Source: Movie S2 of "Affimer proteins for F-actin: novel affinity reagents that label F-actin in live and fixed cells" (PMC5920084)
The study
The authors test Affimers, small synthetic binding proteins selected against F-actin from a phage library, as actin labels. Fused to eGFP and expressed in cells, they are compared with the established live-cell actin probes F-tractin and Lifeact.

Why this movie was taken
It is one of five live time-lapse recordings of B16 cells (mouse melanoma line), each expressing a different actin probe. Which probe is shown here is uncertain: the supplementary list says tdTomato-F-tractin (an actin-binding peptide from rat inositol trisphosphate 3-kinase), whereas the main text's numbering gives eGFP-Affimer 14. Either way, the single grey channel shows where the fluorescent probe is; brighter means more probe. No drug treatment is stated for this series. Single panel, Zeiss 880 confocal with Airyscan, one frame every 10 s, 30 frames, about 4 min 50 s. Clock at top left (min:s); scale bar at top right, 2 µm.

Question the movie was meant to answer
Which structures does the probe label in a living cell, including at the cell edge, and what, if any, changes in them can be followed over time?

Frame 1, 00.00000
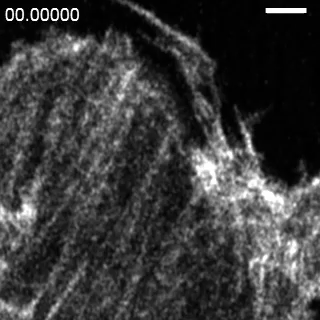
This is the margin of a B16 melanoma cell, where the actin cytoskeleton both pushes and pulls on the membrane. In such cells, Arp2/3-nucleated branched filaments normally grow against the leading membrane to drive lamellipodia and ruffles. Parallel bundles support filopodia, while contractile bundles farther back transmit myosin tension to adhesions. The probe binds filaments, so its brightness reports local F-actin density, plus any unbound probe. The experiment asks whether it marks all these networks and lets their turnover be followed.

At the start the cell holds several of these architectures at once. A convex lobe is fringed by a fine, ragged actin mesh about 1–2 µm deep, probably a lamellipodium, and behind it long, roughly parallel bundles run toward the edge through a dimmer, grainy network. Beside the lobe, the brightest clumps mark dense actin, probably ruffled or folded membrane, although thicker cytoplasm would also concentrate the probe. From there, a thin actin-rich strap arches around the lobe across a dark gap; it could be a ruffle's rim, a retraction fibre or a neighbouring cell's process. Short spikes nearby resemble filopodia. One frame cannot tell whether any edge is advancing or withdrawing.

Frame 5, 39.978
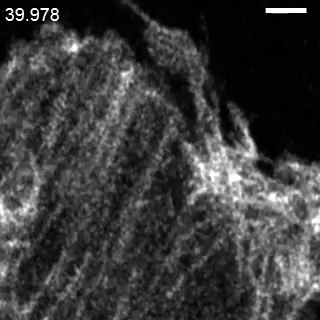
Over these 40 s the cell remodels its protruding membrane much faster than its interior bundles. In the concave margin beside the lobe, a lone spike lengthens and bends, then a small actin loop appears by about 30 s, and by 40 s a mesh-filled sheet has pushed out roughly 1.5 µm. Such rapid growth probably reflects new branched-actin assembly, although a ruffle tipping into the focal plane would look similar.

The strap's far part gathers into a mesh-filled paddle on a thin tail, while its outer edge draws toward the lobe. This favours a flexible membrane fold over a simple retraction fibre, though a neighbour's process remains possible. Deeper in the cell, a dense clump opens into a ring about 2–3 µm long, perhaps a dorsal ruffle or macropinocytic cup.

Most of the lobe's front stays in place, but at 40 s one stretch swells into a small rounded bump that was absent 10 s earlier. The long bundles keep their overall orientation, as expected if they are more stable, crosslinked actin. The probe thus follows both fast and slow actin structures.

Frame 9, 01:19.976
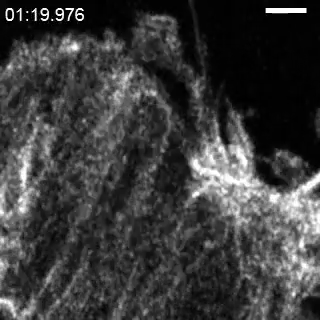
The cell is now folding and condensing its peripheral actin more than it is advancing. The strap's paddle loses its thin tail by about 60 s, curls toward the lobe as an arched rim, then shortens into a compact block. With its far end free and its base still among the spikes, it is most likely this cell's own flexible ruffle, which weakens the neighbour's-process reading.

The new sheet in the concave margin thins to an arch within 10 s and ends as a meshy patch across a dark gap, so its protrusion was brief, or it lifted partly out of focus. The bump on the lobe's front becomes a small ring at 50 s and has flattened by 1:10. At the spike base, scattered clumps merge into a cord about 4 µm long, and a cable re-forms along the neighbouring margin. Myosin may be bundling the mesh, though a membrane fold seen edge-on would look similar.

Deeper in, the ring's lobe-facing wall straightens into a bright streak about 4 µm long, with a fainter one beside it. A dorsal fold turning edge-on or filaments bundling could both do this; no vesicle closure is seen. A fine, filopodium-like filament lengthens outward beyond the strap.

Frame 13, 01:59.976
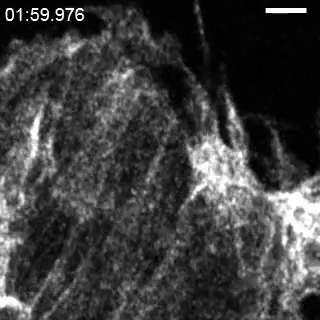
The cell folds its flexible ruffle back against its own lobe. The paddle lengthens and sweeps over the lobe's front by about 1:40, and by 2:00 the two actin meshes look continuous around a dark gap. They may touch or merely overlap in projection. In macrophages, macropinosomes form mostly where ruffles collide [PMC8355319], but fusion cannot be judged here.

The cord at the spike base holds until about 1:40, then breaks up into dense mesh, while a curved cable sharpens beside it. The neighbouring margin's cable gives way to a broad, very bright actin mass; filament assembly or thickening folds could cause this. Behind that margin, a round probe-free cavity, cut by the field edge, has grown to about 1 µm² from 0.3 µm² at the start. It may be a vacuole or a gap in the cell.

In the concave margin, the meshy patch sends out a spike by 1:30 that becomes a thin arch about 3 µm high, so protrusion has resumed. Inside the lobe, the bright streak left by the ring has shifted about 1.8 µm frontward since 1:10, at roughly 2 µm/min, keeping its 4 µm length. Behind it, grainy mesh begins to gather along a transverse border beside a darkening zone.

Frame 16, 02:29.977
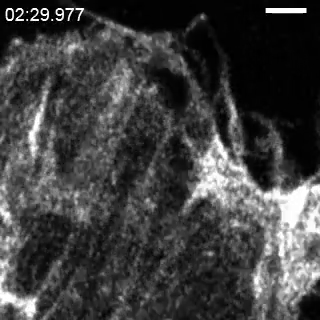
The cell flattens its folded ruffle against the lobe while drawing other peripheral actin into tighter structures. The ruffle's meshy rim flattens by 2:20, and by 2:30 it runs as a nearly straight, thin line along the lobe's front, as if stretched. The dark gap behind it, already bounded by mesh in this plane, shortens from about 4 to 3 µm and becomes rounder. It could be an enclosed pocket, but one optical plane cannot show a sealed macropinosome.

The long filament beyond the strap sways until 2:20. By 2:30 a peaked arch links the strap to the neighbouring spike, so the filament has probably buckled or joined the spike's tip, perhaps edging a thin membrane veil.

The broad actin mass near the concave margin condenses into a bright wedge within the last 10 s. Myosin contraction or a steepening fold could both do this. Inside the lobe, both ends of the bright bundle lie about 1.2 µm farther frontward than at 2:00, and it has thinned. Treadmilling, sliding or a travelling fold would all fit. Behind it, grainy mesh collects into a transverse band with a sharp border against a much dimmer zone, perhaps an actin arc or a dorsal fold's edge.

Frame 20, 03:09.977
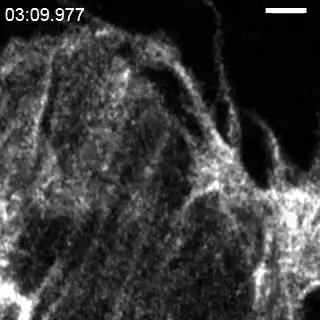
The cell now concentrates actin in the narrow ribs of its folds while losing the finer mesh between them. The ruffle beside the lobe tightens from a broad meshy band into a dense strap, mostly in the last 10 s, and the hollow behind it lengthens into a slit about 4 µm long instead of rounding up. This weakens the enclosed-pocket reading. Bundling under tension or the fold turning edge-on could both produce the strap.

The peaked arch separates by 2:40: one leg shrinks away, while the other straightens and extends out of view. Its earlier link was therefore brief, which makes a stable join unlikely. In the concave margin, the arch loses its inner mesh, leaving a curved spike.

The bright wedge fragments, re-forms by 3:00, then loosens into granular mesh, so lasting contraction is unlikely. Inside the lobe, the bright bundle holds until 2:50, then dims as it reaches nearly to the front. Filament loss behind and gain ahead would explain this, though a slight focus shift could contribute.

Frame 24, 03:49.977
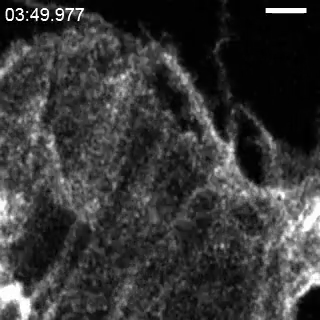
The cell is now dispersing dense actin at the spike base while building it up elsewhere. Beside the concave margin, the bright mass loosens; the cord along its flank lengthens until 3:20, then fades, as does the curved cable. Probe signal at the spike base falls by about a third in 40 s. Meanwhile a bright oblique streak persists farther along the margin from 3:30, a dense actin arc around a dim hollow stays bright deep in the cell, and actin brightens around the probe-free cavity, now about 1.3 µm². Bleaching or a uniform focus change therefore cannot explain the loss. Net filament disassembly is probable, though spreading or folds leaving focus could contribute.

Inside the lobe, the long bright bundle fragments while a shorter one brightens beside it at an opposing tilt by 3:40. By 3:50 both are diffuse, and the second runs rearward to meet a deeper bundle. Individual bundles can thus turn over within tens of seconds.

The ruffle's strap persists, and the slit behind it shrinks by a third to a half, so a narrowing pocket remains possible. The long filament kinks, and the curved spike reaches its base, outlining a gap, while dim mesh spreads beside the spike, suggesting renewed protrusion.

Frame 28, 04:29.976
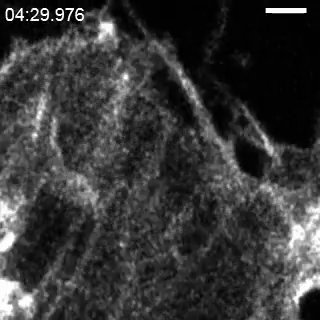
The lobe's front now forms what looks like a small bleb, larger than the brief bump there near 0:50. A round bulge about 1.8 µm wide appears within 10 s at 4:10, moving part of the edge out about 1 µm, faintly outlined; by 4:20 it is smaller with a bright actin rim, and by 4:30 it has collapsed into a dense spot. In blebs studied elsewhere, expansion lasts about 10–30 s, actin then reassembles inside, and retraction takes 1–2 min [PMC4632591]. The order fits, but this collapse is faster; a curling ruffle or small cup closing could look similar.

The folded ruffle's strap straightens and thins while its slit widens again, and a fine filament trails outward from its tip. The curved spike condenses into a short, bright rib while mesh fills the outer part of the gap beside it, shrinking the gap by about 40%. The long filament loses its visible link to that base, by disassembly or leaving focus.

Inside the lobe, a short bundle returns by 4:10 and two are sharp by 4:30, so bundle assembly continues. The margin's oblique streak lasts to 4:20, then breaks into clumps.

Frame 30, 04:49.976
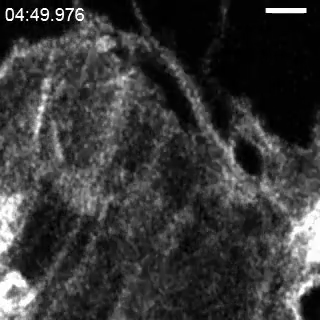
The cell draws the collapsed bulge's actin in from the lobe's front while mesh fills in ahead of it. The dense spot moves about 0.7 µm inward in 20 s, nearly all of it in the first 10 s, and loosens into a small clump. Bleb retraction, retrograde actin flow or a ruffle folding backward would each explain this; a steady flow fits the abrupt stop less well.

The folded ruffle's strap bends at its tip by 4:40 and joins the lobe's front more smoothly, while the slit behind it widens rather than closes. Bounded by mesh in this plane, the slit is nearly 5 µm long, but a sealed compartment is unproven. In the concave margin, the bright rib loosens into mesh, and the gap beside it narrows into a rimmed oval about 2 µm long, probably as surrounding sheets spread.

Inside the lobe, the patchy bundle becomes a line about 3 µm long by 4:40 and persists, suggesting filament addition or alignment. Deep in the cell, the dense actin mass that had filled its earlier hollow opens again into a ring, perhaps a dorsal ruffle or cup; 10 s is too short to call it lasting. The probe thus follows assembly and dispersal together to the end.

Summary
The margin of this B16 cell remodels several connected actin networks at once, and its main lobe advances little. Branched actin probably supports the fringe and ruffles, and bundled actin the spikes and interior lines; these identities come from shape, not markers. By 0:40 a sheet has grown about 1.5 µm in the concave margin and a flexible, strap-like ruffle has gathered into a paddle. The ruffle folds onto the lobe by 2:00, flattens by 2:30 and tightens into a strap by 3:10. The slit behind it stays dark, shrinking by 3:40 and widening again by 4:50. Signal at the spike base roughly halves between 2:30 and 3:50, while actin builds deep in the cell and around a probe-free cavity. Inside the lobe, a ring's wall becomes a bright streak that shifts frontward at about 2 µm/min, fades by 3:50 and is replaced from 4:10. A bulge at the front collapses into a spot between 4:10 and 4:30, which then moves inward. Assembly, disassembly, folding and perhaps contraction all plausibly contribute.

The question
The movie answers this partly, and well at the level of structures. The probe labels the ragged lamellipodium-like fringe, ruffles, filopodium-like spikes, interior bundles, grainy mesh and dense clumps (0:00). At the edge, one can follow spike and sheet growth (0:00–0:40), ruffle folding (1:20–2:30) and tightening (3:10), and narrowing of the gap in the concave margin (3:50–4:50). Interior bundles move, fade and reappear (1:10–2:50, 3:50, 4:10–4:50), and a transverse band gathers behind them (1:50–2:30). It cannot show that every actin structure is labelled, that the probe leaves dynamics unaltered, or how it compares with other probes; if the probe is F-tractin, high expression is reported to bundle actin [PMC11809415]. One optical plane also leaves assembly, folding and focus changes partly unresolved.

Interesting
The lobe's bright bundle began as the wall of a ring, shifted about 3 µm frontward from 1:10 to 2:50, faded by 3:50, and was replaced by one in nearly the same place and tilt. A dorsal fold, or an adhesion that templates reassembly, might explain this. I am fairly sure of the shift and recurrence, unsure of the cause; image paxillin and membrane with the probe in fast z-stacks.

The folded ruffle bounds a dark slit in this plane from about 2:00. This could trap fluid, as in macropinocytosis, but the slit also stretched, shrank and widened, so confidence is low. Add fluorescent dextran, take z-stacks and look for sealed, dextran-filled vesicles.

The spot at the lobe's front moved about 0.6 µm inward in 10 s, then almost stopped. Retrograde flow, a folding ruffle or a retracting bleb could each explain it. I am fairly sure of the movement, not the mechanism. Follow photoactivated actin and a membrane marker, then compare Arp2/3 and myosin inhibition.

